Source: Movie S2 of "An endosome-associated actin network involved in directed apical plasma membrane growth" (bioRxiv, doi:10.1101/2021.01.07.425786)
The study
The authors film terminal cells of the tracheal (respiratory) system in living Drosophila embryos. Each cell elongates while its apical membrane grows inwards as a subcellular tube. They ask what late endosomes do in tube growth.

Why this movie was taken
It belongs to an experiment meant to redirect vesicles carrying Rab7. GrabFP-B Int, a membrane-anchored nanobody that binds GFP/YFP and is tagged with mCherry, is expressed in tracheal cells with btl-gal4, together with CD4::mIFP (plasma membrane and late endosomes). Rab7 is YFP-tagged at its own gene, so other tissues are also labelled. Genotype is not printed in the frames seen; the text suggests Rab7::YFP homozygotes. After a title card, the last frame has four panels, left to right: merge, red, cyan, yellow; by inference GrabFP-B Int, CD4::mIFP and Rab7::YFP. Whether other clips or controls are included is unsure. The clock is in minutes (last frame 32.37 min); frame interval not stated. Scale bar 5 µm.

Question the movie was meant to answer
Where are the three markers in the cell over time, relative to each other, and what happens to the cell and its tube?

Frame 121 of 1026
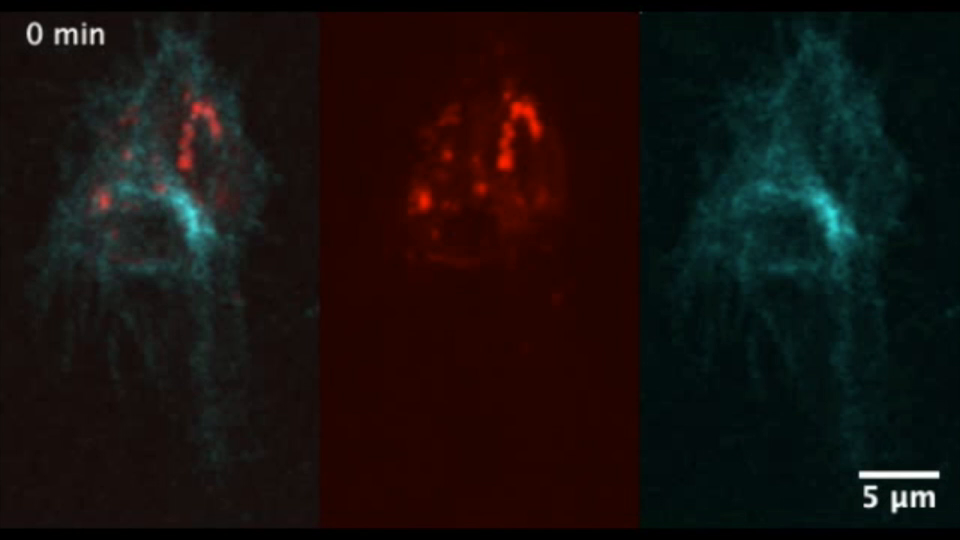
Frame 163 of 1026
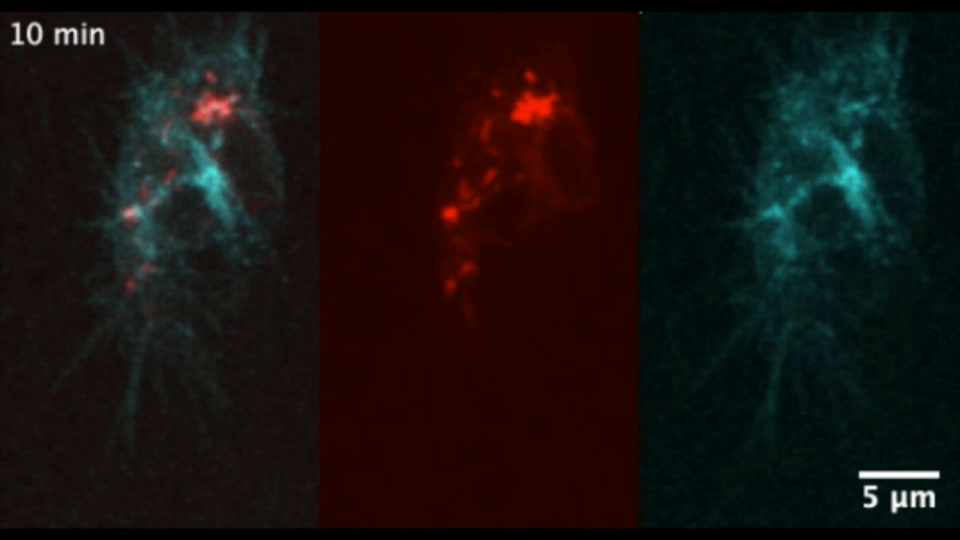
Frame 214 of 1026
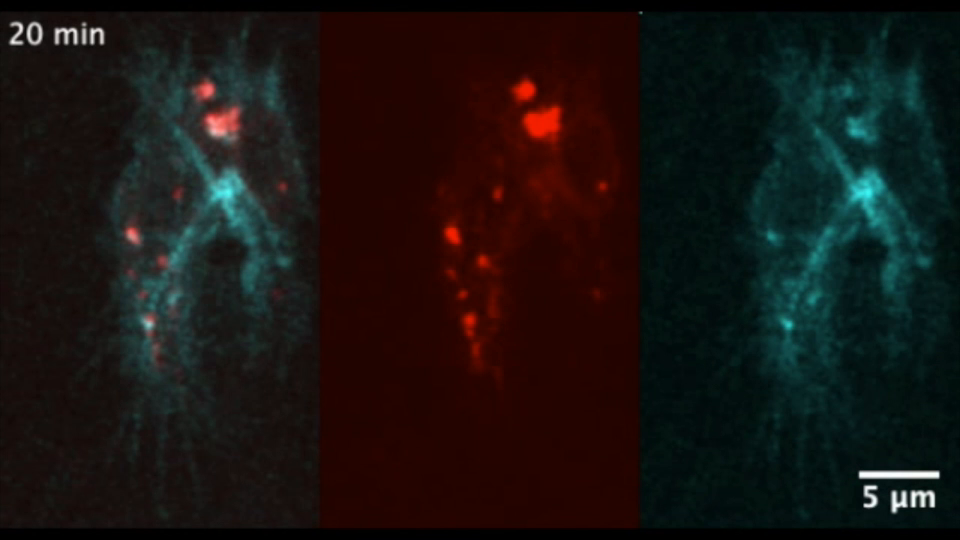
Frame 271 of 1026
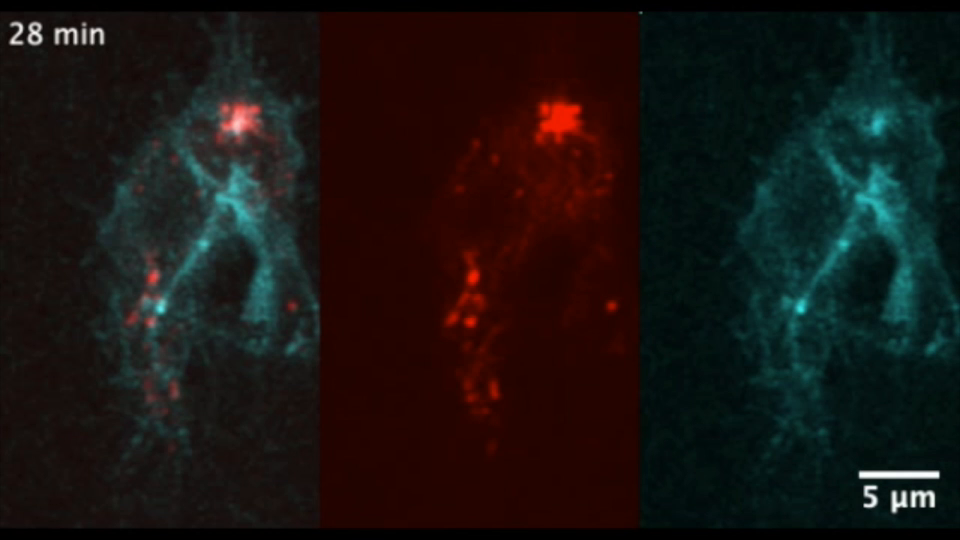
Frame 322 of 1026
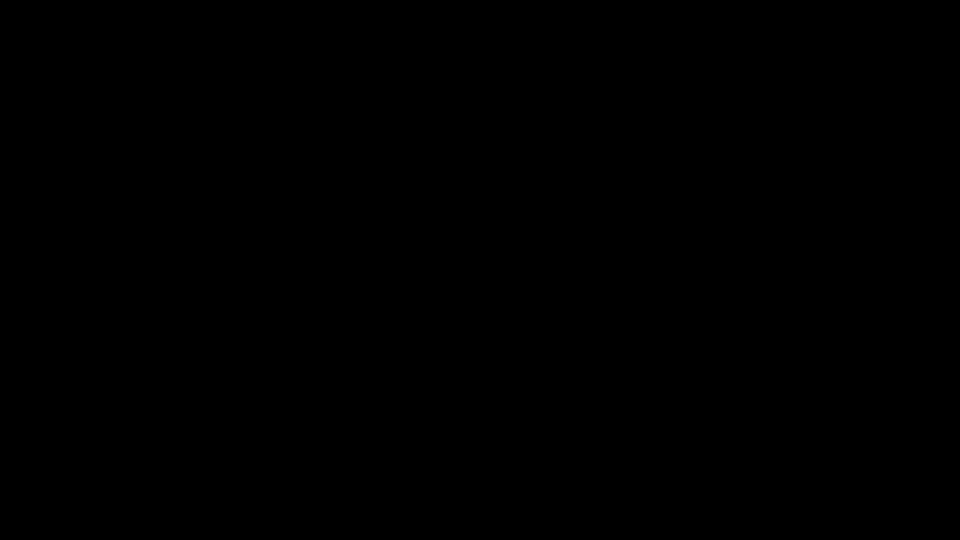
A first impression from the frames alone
Across the three cells, a probable tube goes with anchor-poor CD4 endosomes at its leading end, while the tubeless cell's main forward pool is anchor-loaded. Seen: in clip 1 a CD4 bead near the end of the growing arm carries little anchor at 28 min. In clip 2 the CD4 spots at the tip carry little anchor or Rab7::YFP at 37 to 40 min, when paired tube-like walls run up the process. In clip 3, labelled 'No tube formed', the main CD4 mass that reaches the front is strongly positive for anchor and Rab7::YFP. Inference: a free late-endosome pool at the tip, rather than the presence of endosomes there, may be what permits tube extension, and variable escape from the anchor could explain why one cell makes a tube and another does not. There is one cell per clip, clip 2's tip compartment did carry anchor at 15 to 20 min, and clip 3 also has a small anchor-poor CD4 rod at 32 min, so this is only a pattern to test.

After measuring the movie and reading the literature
Trap load on leading endosomes varies over time
In three filmed fly tracheal cells, the foremost endosomes of the tubeless cell were mostly loaded with the protein trap and those of one tube-forming cell were mostly not, but both tube-forming cells carried loaded endosomes at the front at some times, and the source paper says every normally guided cell had a trap-carrying endosome ahead of its tube.

The causal test comes first: whether the trap load of leading endosomes decides tube formation cannot be tested with one cell per clip and no lumen marker. What can be tested is whether the described contrast is stable, and what the paper reports for more cells.

At the frames named, the description holds. Clip 1's bead at 28 min has an anchor-to-CD4 ratio of 0.20, clip 2's tip at 35-40 min 0.13-0.21, and clip 3's main mass 0.63-1.36 at 10 of 10 time points. A rule that takes the most forward CD4 spot at every time point also separates clips 2 and 3: poor at 11 of 15 against loaded at 8 of 10. This favours the first reader and goes against pure heterogeneity, although display scaling differs between the clips.

The contrast is not absolute. Clip 2's tip was loaded with anchor and Rab7::YFP at 15-20 min; Figure 2E appears to show this cell then, with the tip vesicle arrowed as triple-positive beside the tube tip. Clip 1's foremost spot was loaded at 5 of 9 time points, but that clip is captioned without Rab7::YFP, so the anchor has no target and it cannot speak to escape from trapping. Clip 3 keeps an anchor-poor CD4 rod near its front for five time points, 22-32 min, although the rod is the foremost spot by rule only at 30 min. Its title card says no tube formed.

The population evidence is the authors'. They state that in all homozygous cells with unaffected guidance the leading vesicle carried both anchor and Rab7, and that heterozygotes with Rab7::YFP-free tip vesicles still had more misguided tubes. The first statement meets the reader's own refutation criterion. They describe the no-tube class as cells with a single aggregate of all three markers.

My reading is that trap load is mixed and changing in 3 of 3 cells, and that the tubeless one is the published strong-aggregation phenotype. The cause of the variation, and whether aggregation blocks the tube, are untested. A graded effect stays open: the Figure 2D tip vesicle is CD4-bright with visibly less anchor than shaft puncta (one cell, by eye).

The three other movies opened lack the anchor. The nearest other paper opened, PMC7429744, describes Rab7-carrying CD4 endosomes ahead of normal tubes. What is left as new is small: a three-cell time course, and an anchor-poor CD4 compartment in the 'single aggregate' cell. Interest is low.

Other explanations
1. Reader's binary hypothesis: a free tip pool permits extension, a loaded one does not. FOR: clip 2 against clip 3 by rule. AGAINST: the authors state that in all homozygous cells with unaffected guidance the leading vesicle carried both anchor and Rab7 (the number of cells checked for this is not given), which meets the reader's refutation criterion; Fig. 2E arrows the clip 2 cell's tip as triple-positive beside the tube tip; clip 1 is loaded at 5 of 9. About 0.07.
2. Graded dose: some anchor is tolerated, heavy aggregation blocks the tube. FOR: the Fig. 2D tip vesicle is CD4-bright with visibly weaker anchor than shaft puncta (by eye, 1 cell); clip 2 against clip 3. AGAINST: clip 1, although it is captioned without Rab7::YFP, so the anchor has no target there. About 0.25; compatible with the best account.
3. Reverse causation: without a tube the aggregate is not refreshed or cleared. Untested; about 0.2, overlapping 2.
4. Display scaling or motion between channels. A 6 px search raises some clip 1 and early clip 2 values (5 min 0.42 to 0.61; 12.5 min 0.31 to 0.54), not the late clip 2 tip or the clip 3 rod. About 0.1 as a full account.

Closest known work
Nearest: the source preprint 10.1101/2021.01.07.425786 (relevant passages and Fig. 2 opened): same cells, leading-vesicle composition related to tube outcome. Left over: only the time course of the ratio in three cells and the separate anchor-poor rod in the tubeless one. Nearest other paper: PMC7429744 (passages opened): CD4 late endosomes carrying Rab7 move to the space ahead of the tube in normal cells; no trap. PMC7056964 (passages opened): knock-down of YFP-tagged Rab7 in trachea gives excess terminal cells and unfused branches; the passages show no tip-endosome imaging. PMC5388529 (search abstract only): origin of the GrabFP traps. Searches in checks showed nothing closer.

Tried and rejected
Panel misregistration: zero shift where testable. Channel lag: 6 px search. Hand-picking of spots: rule-based foremost spot at two thresholds; this strengthened the clip 2 against clip 3 contrast and weakened my first wording, and the rule may pick a body or membrane spot at a few time points (for example clip 2 at 22 and 2.5 min). Clip 2 at 0 min has a text label next to the tip and was left out of the rule-based test. Tube presence: CD4 profiles at my smoothing showed no clear paired walls in clip 3, nor in clip 2 where a tube is reported, so they fail as a test; I rely on the authors' label.

